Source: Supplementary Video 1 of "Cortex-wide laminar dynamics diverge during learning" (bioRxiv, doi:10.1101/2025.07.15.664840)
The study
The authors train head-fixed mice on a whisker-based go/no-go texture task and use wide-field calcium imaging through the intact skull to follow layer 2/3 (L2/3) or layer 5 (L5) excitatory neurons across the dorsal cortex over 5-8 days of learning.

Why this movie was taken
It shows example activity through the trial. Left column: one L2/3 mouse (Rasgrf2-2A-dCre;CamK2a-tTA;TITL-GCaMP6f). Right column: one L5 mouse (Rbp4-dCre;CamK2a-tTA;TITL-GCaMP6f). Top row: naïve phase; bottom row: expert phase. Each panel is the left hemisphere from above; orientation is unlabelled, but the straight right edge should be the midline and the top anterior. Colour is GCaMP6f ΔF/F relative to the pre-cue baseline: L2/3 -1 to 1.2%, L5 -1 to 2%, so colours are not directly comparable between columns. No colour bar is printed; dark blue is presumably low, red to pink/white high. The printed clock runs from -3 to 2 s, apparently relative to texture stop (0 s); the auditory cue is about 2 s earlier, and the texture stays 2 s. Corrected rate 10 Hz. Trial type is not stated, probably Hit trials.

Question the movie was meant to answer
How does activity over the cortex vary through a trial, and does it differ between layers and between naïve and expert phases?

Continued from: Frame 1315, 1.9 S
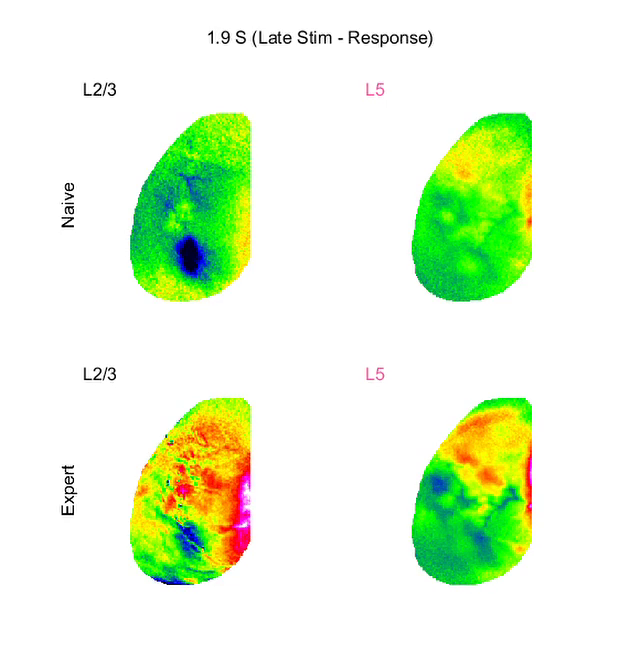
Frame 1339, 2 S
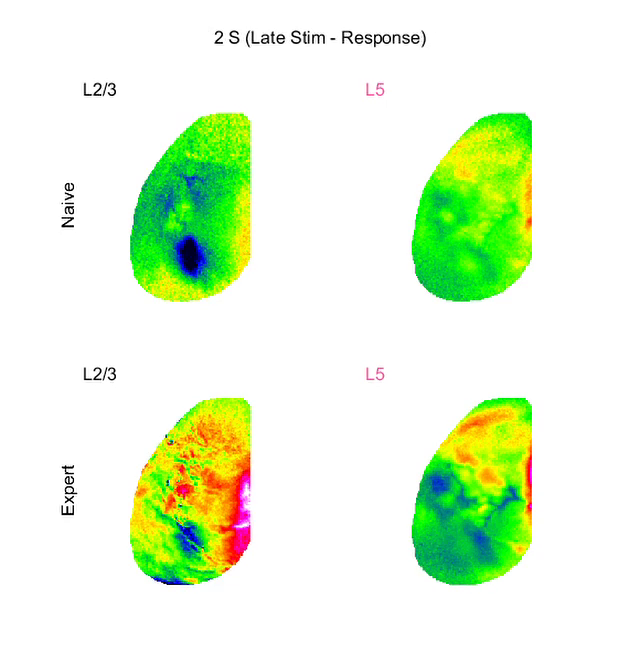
The layers keep diverging slowly as the texture reaches its nominal withdrawal, and nothing new is triggered. Expert L5 loses a little more frontal and central signal, as expected while movement or preparatory drive fades; naïve L5 stays weak. Expert L2/3 holds most of its frontal activity and its saturated medial strip, while naïve L2/3 barely changes and its trough persists. The movie ends before these states resolve, so it cannot show whether the medial signal tracks outcome.

In expert L5, the dips near the lateral patch and the former posterior focus deepen slightly, as do dark, branching lines between central and posterior cortex. Their vessel-like shape suggests blood-volume absorption, or imperfect correction for it, here too. Low late signal in either layer is therefore weak evidence for suppression; the rises above reference are harder to explain this way, except along the midline sinus.

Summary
Excitatory neurons across dorsal cortex carry a trial as a sequence of regional states, reported by GCaMP6f as spike-linked calcium. From -3 to -2.1 s, activity drifts weakly around a reference that seems to be set at -2.7 to -2.5 s. At -2 s the cue activates probable auditory cortex in both layers and phases, and broader activity follows: strongest in naïve L5 by -1.9 s, and in expert L2/3 from -1.6 s. By -0.9 s activity concentrates in posterior cortex, probably rostrolateral and visual areas. It then passes forward into barrel cortex, which peaks around -0.3 s in the naïve phase and saturates from about -0.5 s in the expert, probably as whiskers meet the texture, and decays after the stop. Central cortex, probably limb somatosensory-motor, outlasts it in the expert, especially in L5, where it had climbed from about -1.3 s. Frontal cortex joins in expert L2/3 and L5 by 0.9 s. From about 1.4 to 2 s, L5 winds down while expert L2/3 sustains frontal and medial signal. Movement, including early licking, could drive much of this, and blood volume probably contributes to late decreases.

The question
The movie answers partly. It clearly shows that activity changes region through the trial: auditory (-2 s), posterior (-0.9 s), barrel (-0.3 s), then central and frontal (0.2-0.9 s, mainly expert). A rostrolateral-to-barrel order was also reported for L2/3 in an earlier study of this task (PMC7142160). The layers share the auditory, posterior and barrel steps but differ afterwards: at 0.2 s L2/3 has a deep posterior trough where L5 stays raised, and at 2 s medial L2/3 is high in the expert while L5 fades. After the cue, L5 is weaker and L2/3 stronger in the expert, and the companion learning map agrees in sign. Later, expert maps show stronger central and frontal activity in both layers, whereas at -0.9 s naïve and expert L2/3 nearly match. One mouse per layer, unstated trial type, different scales and no behaviour leave layer and learning effects unproven.

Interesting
1. L2/3 posterior cortex switches from strong activity at -0.9 s to a trough that is off the bottom of the scale by 0.2 s; it lasts to 2 s in the naïve phase and shrinks in the expert. This could be local suppression or blood-volume absorption; I favour a mixture, with low confidence, because vessel-like shadows appear and expert L5 later dips nearby. A calcium-independent reference channel, GFP-only mice and single-cell recording would separate them.

2. A lateral L5 patch falls before the cue (-2.2 s), is deepest near -1.4 s and returns close to reference by about -0.2 s, in both phases; in the expert it dips again around 0.2-0.6 s and at the end. It is probably face or mouth cortex, quietening as movement stops. In a delayed-lick task, orofacial cortex was suppressed after whisker touch, helping to withhold early licks (PMC8285666), but here the dip starts before touch and needs no learning. I am fairly sure the dip is real, but unsure of its cause. Sensory mapping with face video, plus recordings from inhibitory neurons, would test this.

3. Expert L2/3 medial signal, probably retrosplenial, climbs from 1.4 s to saturation by 2 s. It could carry outcome expectation; confidence is low because brain motion and midline sinus blood remain possible. Reward omission, Hit versus false-alarm comparison and motion controls would help.

